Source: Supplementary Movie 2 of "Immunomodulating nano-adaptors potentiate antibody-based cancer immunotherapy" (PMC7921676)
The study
The authors attach two kinds of antibody, one against immune cells and one against tumour cells, to a single nanoparticle, and compare this with the same antibodies given free or on separate nanoparticles.

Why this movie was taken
It is one of four films of the same co-culture under different treatments (IgG control, free antibodies, antibodies on separate nanoparticles, both antibodies on one nanoparticle). This one has free, soluble anti-PD1 and anti-PDL1 (10 µg/mL), with no nanoparticles. Mouse B16-F10 melanoma cells express mCherry (red). Stimulated mouse CD8+ T cells, seeded at ten per tumour cell, are labelled with CellTrace Blue (blue). Annexin V-FITC in the medium (green) marks apoptotic cells. Single merged panel from a high-content imaging system; the methods give one image every 45 min for 48 h, which fits the 65 frames. No clock or scale bar is visible in the frames seen.

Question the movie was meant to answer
With free antibodies present, what happens to the tumour cells and T cells over time, and does the apoptosis marker appear on the tumour cells?

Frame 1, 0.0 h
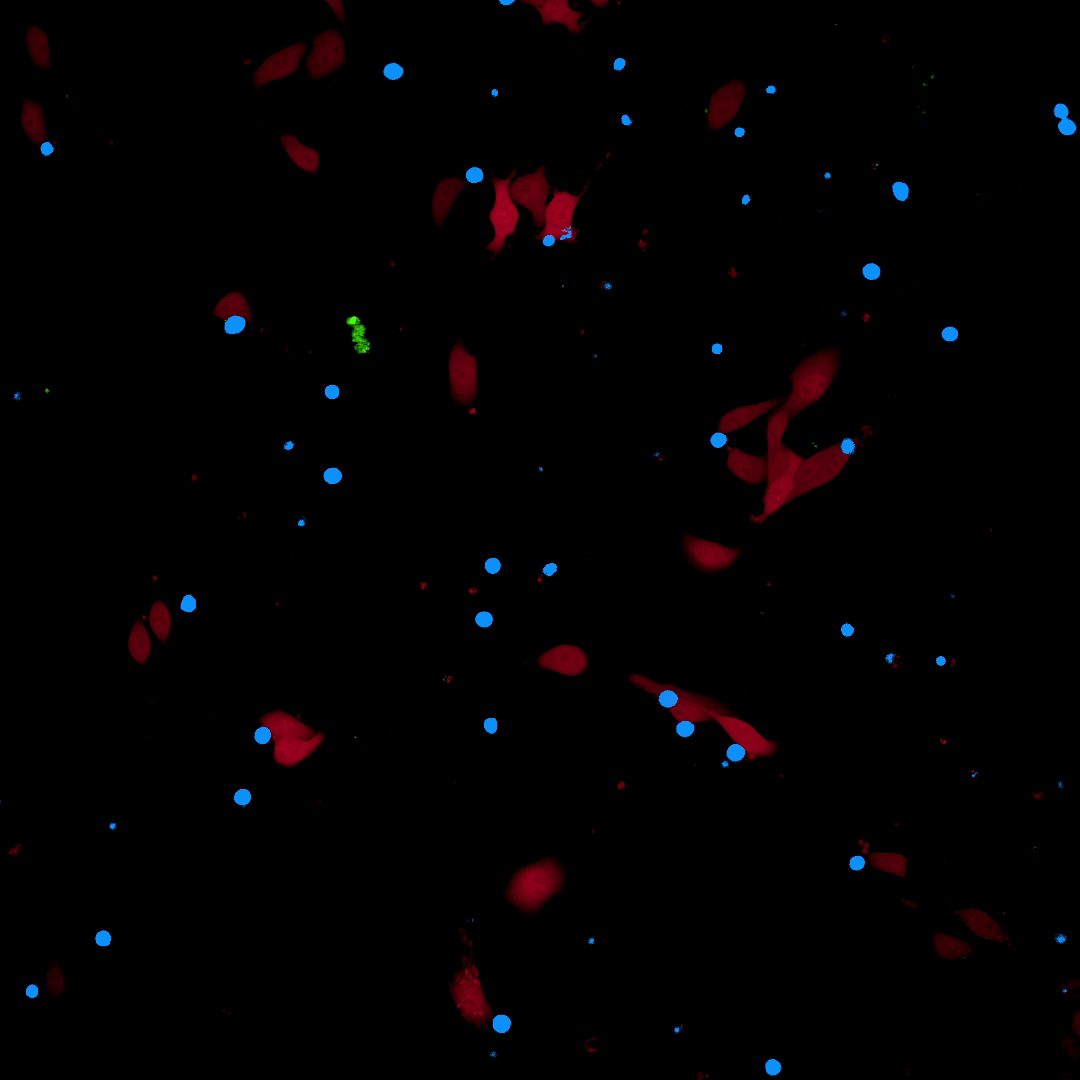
This co-culture pairs adherent B16-F10 melanoma cells with activated CD8+ T cells that could kill them. In general, a CD8+ T cell whose receptor recognises peptide on MHC-I forms a synapse and releases perforin and granzymes. The target's caspases then drive phosphatidylserine to the outer membrane leaflet, where annexin V binds it. PD-L1 on the tumour cell engages PD-1 on the T cell, which recruits phosphatases that damp receptor and CD28 signalling. Soluble anti-PD1 and anti-PDL1 should lift that brake, but they do not physically tie the two cells together, so each T cell must still find and recognise its target. B16-F10 cells typically carry little MHC-I until exposed to interferon-γ, which also raises PD-L1, so recognition may be limiting.

At the start the melanoma cells look healthy: spindle-shaped or polygonal, spread, singly or in small groups, with mCherry retained throughout the cell. Most T cells are compact, round and scattered; several touch tumour cells, but one frame cannot distinguish synapses from chance settling. Far fewer than ten per tumour cell are visible, perhaps because many are loosely settled or out of focus. Smaller CellTrace-positive particles are probably T-cell fragments. Annexin V marks essentially one clump lacking mCherry, probably an already dead cell, and no intact tumour cell is clearly labelled.

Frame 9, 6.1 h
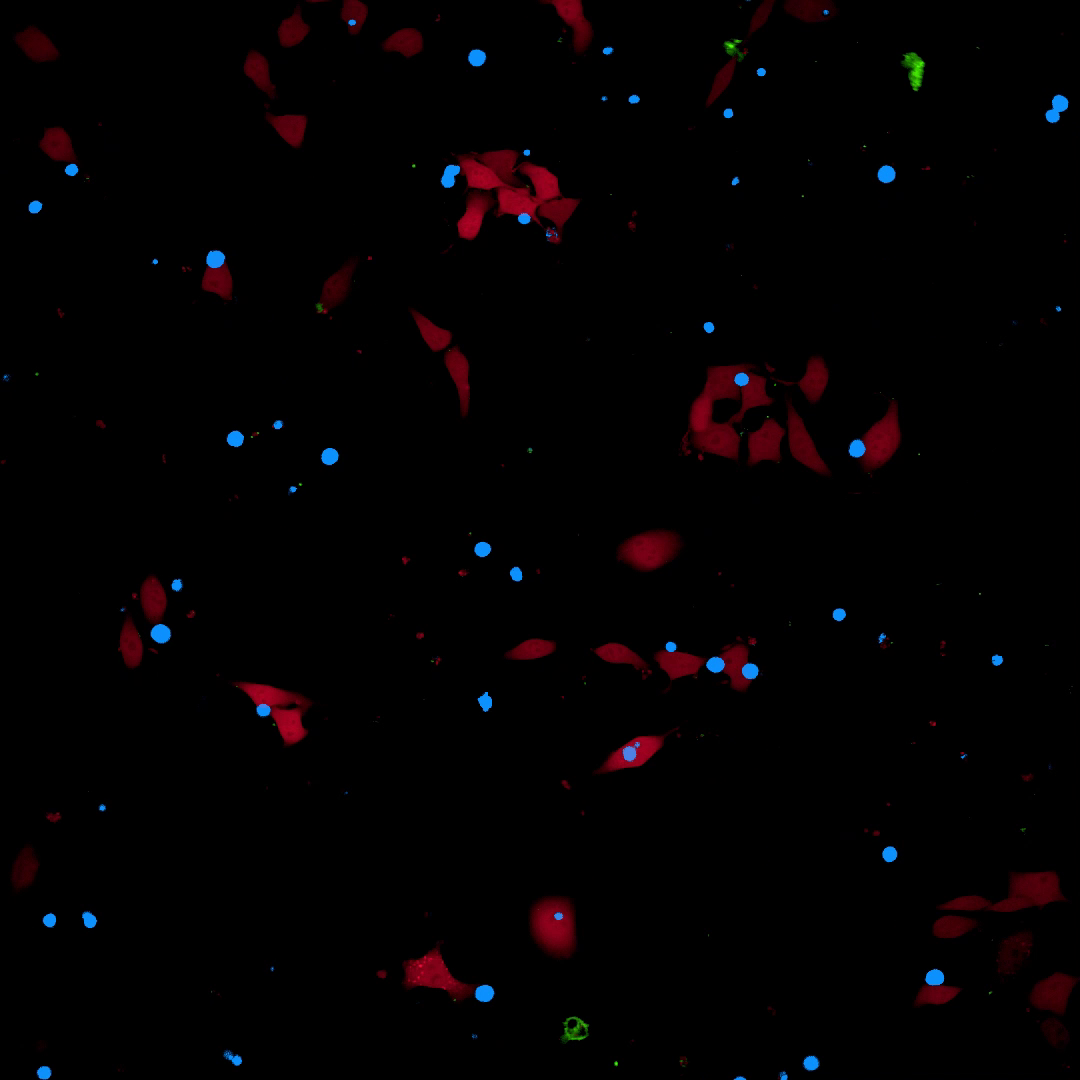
The melanoma cells are migrating and dividing, with no visible killing by the T cells. A lone spindle cell near the middle of the field becomes two between 2.3 and 3.0 h, and another cell above it is a pair by 5.3 h. The larger groups rearrange and loosen, and their cells keep mCherry and spread shapes.

Several T cells stay on tumour cells for hours: one sits on the same bright melanoma cell throughout, and two travel with a neighbouring pair. Those targets remain intact and annexin V-negative, so lasting contact is not producing a detectable lethal hit. Perhaps recognition is weak because B16 MHC-I is low, or the T cells simply adhere; unblocking PD-1 cannot supply a missing receptor signal. One T cell briefly elongates along a tumour group at 3.0 h, showing it can change shape, but many unattached ones barely move.

Annexin V marks a few new clumps and a ring lacking mCherry, probably debris or dead cells. The original clump shrinks to a speck beside a tumour cell, perhaps broken up or engulfed.

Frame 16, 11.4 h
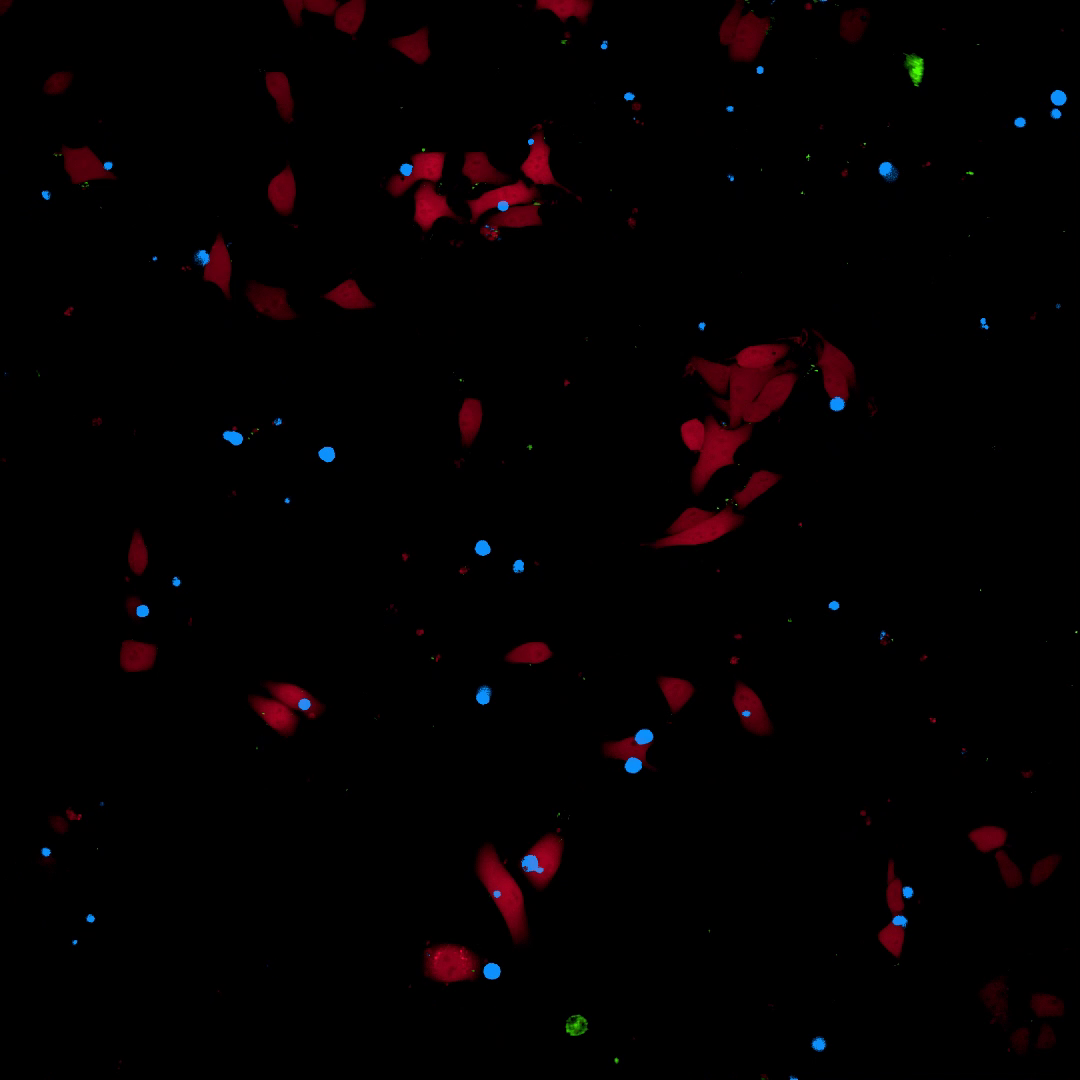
The melanoma cells keep migrating and dividing, and those touching T cells still survive. In the big tumour group, a bright cell has become two joined by a narrow waist at 6.9 h, and a rounded cell at 9.9 h is replaced by two small ones by 10.7 h. Another cell near the field's edge is two by 9.9 h. All four cells of the central row persist: two T cells ride one of them as it crawls away from its neighbours, and a smaller one rides another. The bright cell that has carried a T cell since the start migrates until it meets a large melanoma cell. These T cells are probably stuck to the tumour surface and carried along by tumour movement. Survival through such long contact suggests that recognition or lethal delivery is limiting, not PD-1 signalling alone; in other work, even antigen-specific T cells left over 90% of B16-F10 targets alive after a single contact (PMC8410835).

T cells look worse: the number of full-sized ones falls from about 33 to 21, and several smooth, round ones become lobed or shrunken, including the one on the bright cell. They may be deteriorating, perhaps for lack of cytokine, though they show no clear annexin V. Annexin V remains on the old dead clumps, and the former ring has filled in; no intact melanoma cell is convincingly labelled.

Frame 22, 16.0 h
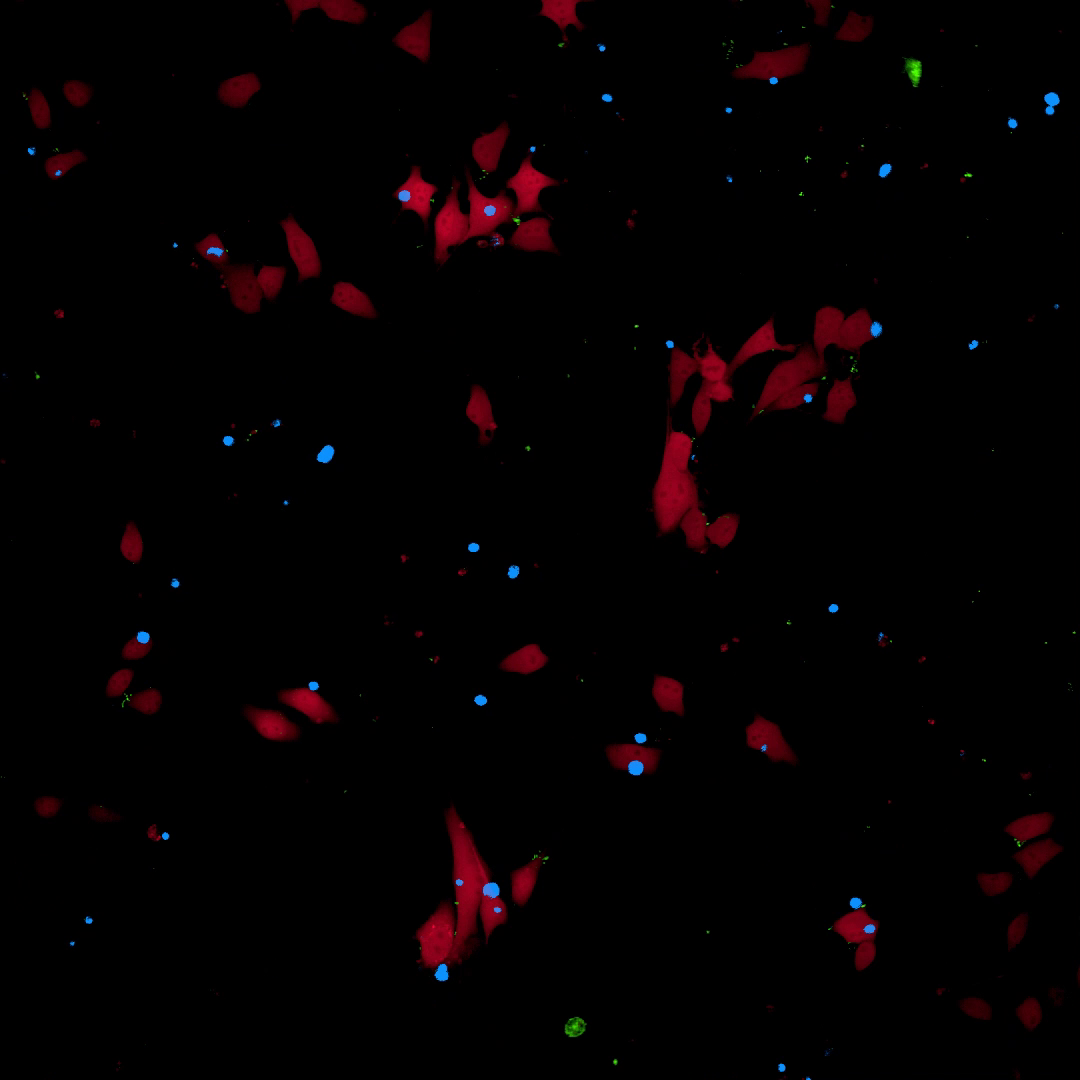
The melanoma population is still growing, and one tumour cell divides while carrying a T cell. Between 12.2 and 13.0 h, the bright carrier, now pressed against the large elongated cell, becomes two. One daughter keeps the T cell and stays wedged against that neighbour, while the T cell-free daughter crawls away as a thin spindle. At 12.2 h only a scrap of the T cell shows, probably because the compact mother lifted it out of focus. Division by a cell in contact with a T cell since the start is good evidence that it received no lethal hit.

Near the side of the field, the squarish cell beneath another T cell-bearing cell also becomes two between 12.2 and 13.0 h, and its T cell-bearing neighbour survives. The large group opens into an arc as its cells crawl apart. Within it, a contracted, two-lobed cell with fine processes appears at 16.0 h; this could be division or retraction, and it lacks annexin V.

Several unattached T cells shrink, probably from worsening health, without clear annexin V labelling. Annexin V specks collect between tumour cells and at the tip of the T cell-free daughter but outline none of them, so debris or shed membrane seems likelier than tumour apoptosis.

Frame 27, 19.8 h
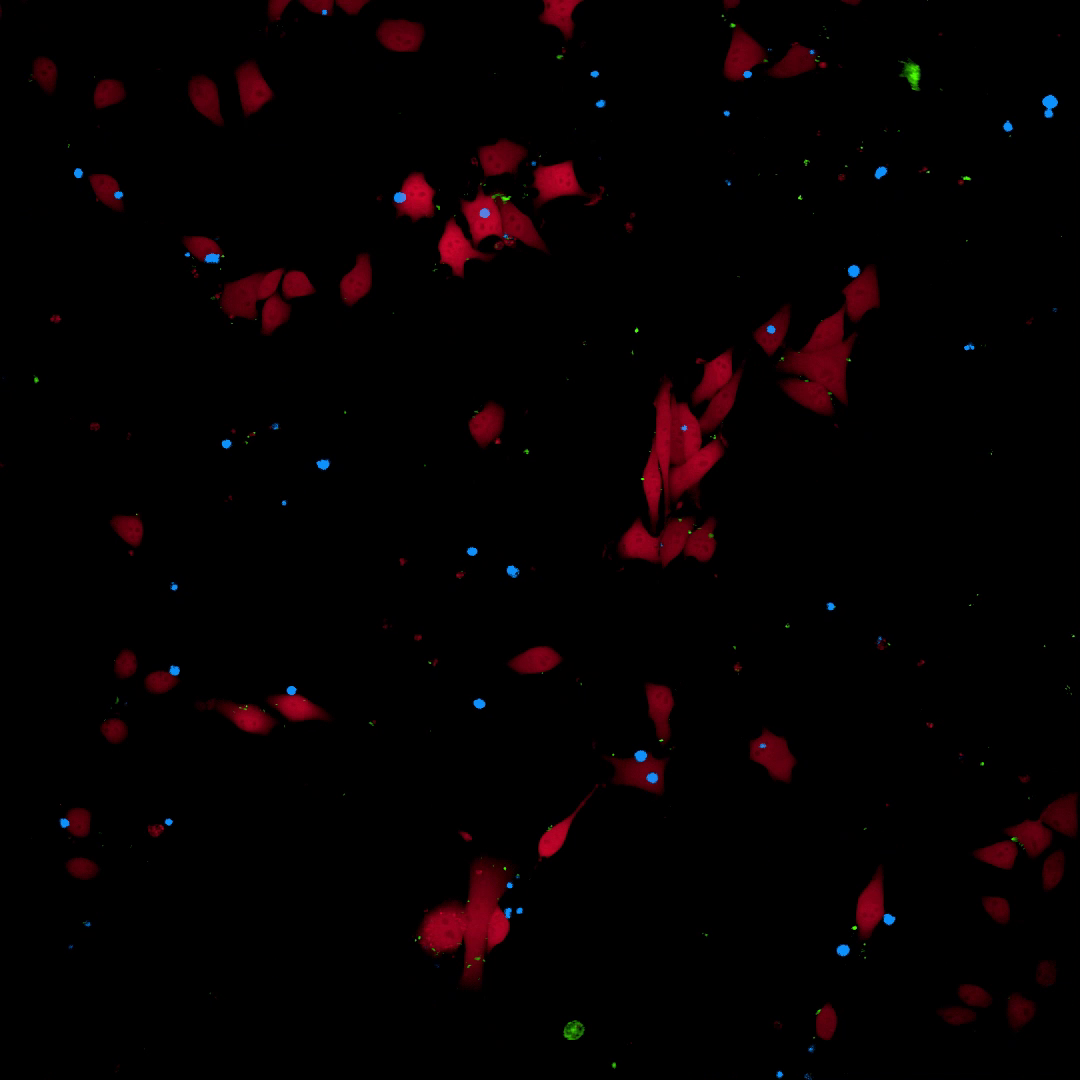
The melanoma cells keep dividing while some T cells break up, so the balance is tilting toward the tumour. In the row left of the upper cluster, an elongated cell gives way to two round daughters at 18.3 h, which flatten again over the next 1.5 h. The two-lobed cell I flagged in the large arc resolves by 16.8 h into two spread cells joined by a narrow waist, which favours division over injury. The arc's cells then stretch into a parallel spindle bundle, probably by crawling along one another.

In the lower group, two T cells touching tumour cells break up. The one against the large granular cell is pinched in two at 16.0 h, a dim remnant at 16.8 h and mere specks by 17.5 h. The large one on the recently divided daughter separates into several small CellTrace-positive pieces between 17.5 and 18.3 h. The tumour cells survive both times. This looks like T-cell death, perhaps from cytokine shortage; PD-1/PD-L1 blockade alone would not necessarily prevent it. The pieces lack strong annexin V, so a dispersing cluster remains possible for the larger one. Annexin V specks still touch melanoma cells without outlining any.

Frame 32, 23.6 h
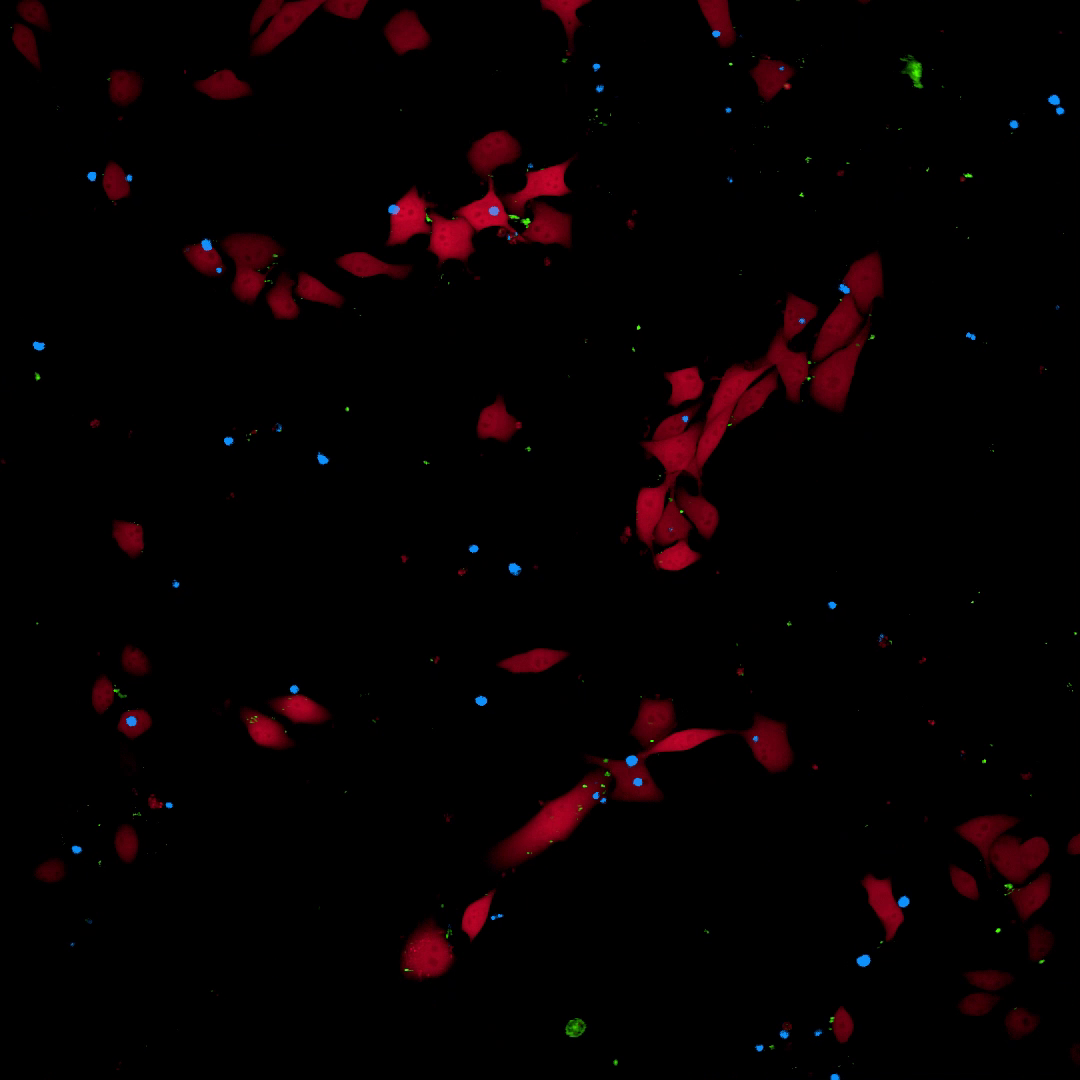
The melanoma cells remain strongly migratory, and their encounters with T cells still produce no visible killing. A bright spindle cell, led by a long process, reaches the tumour cell carrying two T cells by about 21.3 h. It then slides across that cell, past both T cells, and by 23.6 h stretches to a second T cell-bearing cell, with all three intact. Behind it, the largest cell of the lower group peels away and elongates along the same path. The large arc and the neighbouring cluster now join into one chain, at least partly by migration.

The elongating cell drags two of the T-cell pieces and several annexin V specks with it, strengthening the case for material stuck to a living tumour surface. The T cell atop the chain shrinks and becomes irregular, probably deteriorating. An unattached one disappears after 21.3 h, whether by detachment or death is unclear. Annexin V gathers between intact cells of the small group near the field's edge, but this looks more like debris than tumour apoptosis.

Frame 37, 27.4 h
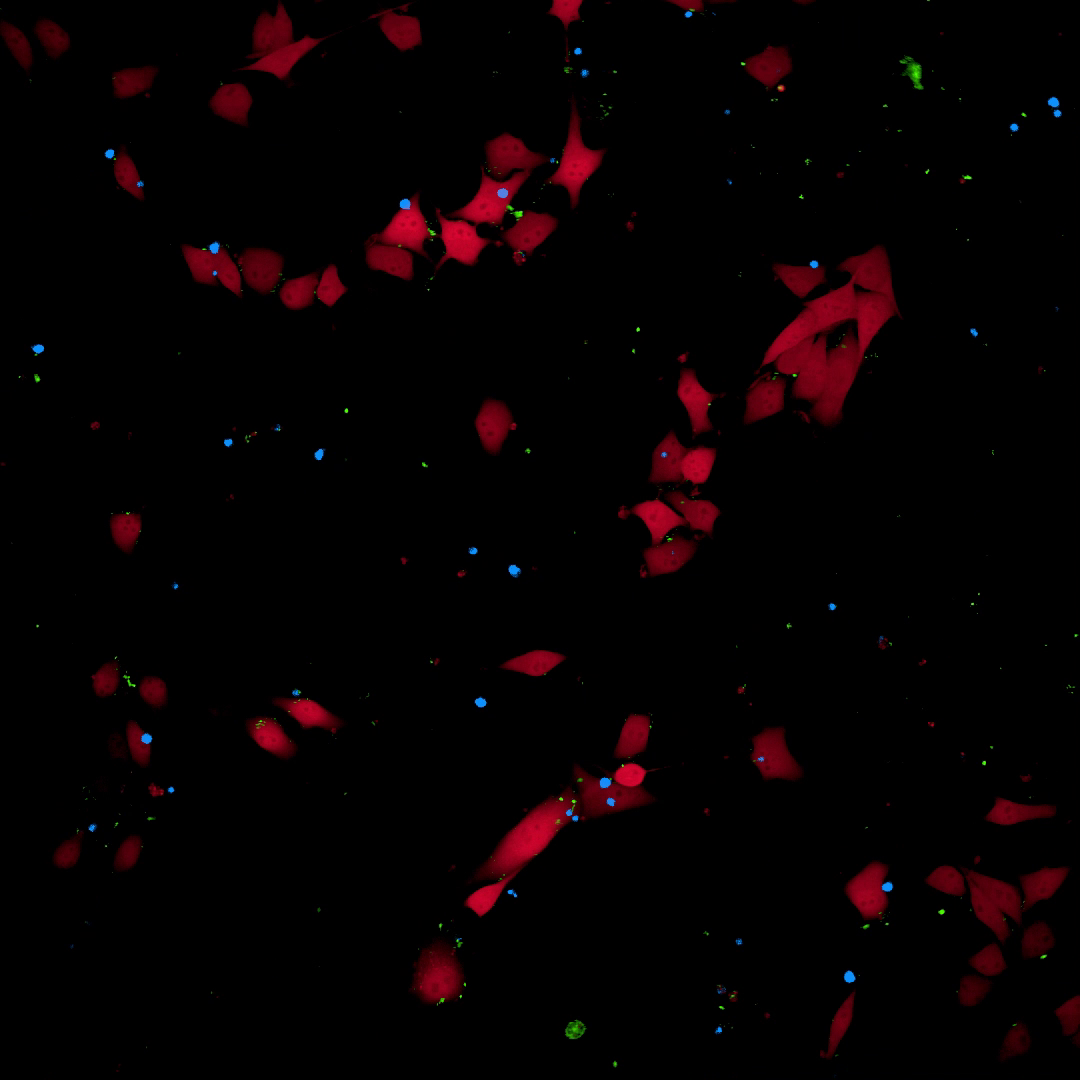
The melanoma cells are reorganising by migration, and those touching T cells still survive. The chain breaks between 25.9 and 27.4 h as its middle spindle cells crawl into the upper cluster and pack side by side, leaving the lower group behind. The break therefore reflects movement rather than killing. Meanwhile, the bright spindle cell lets go of the second T cell-bearing cell after 25.1 h and retreats to the one carrying two T cells. By 27.4 h it is compact, with fine processes. Because it keeps its mCherry and lacks an annexin V outline, retraction or early mitotic rounding is likelier than apoptosis, though one frame cannot settle this.

T cells continue to be lost: the irregular one atop the chain breaks up or fades around 24.4 h and is then gone, while its host persists. The T cell there now arrived with a neighbouring tumour cell. Several near the bottom of the field dwindle to faint pieces, probably dying. Annexin V still marks mainly debris between cells.

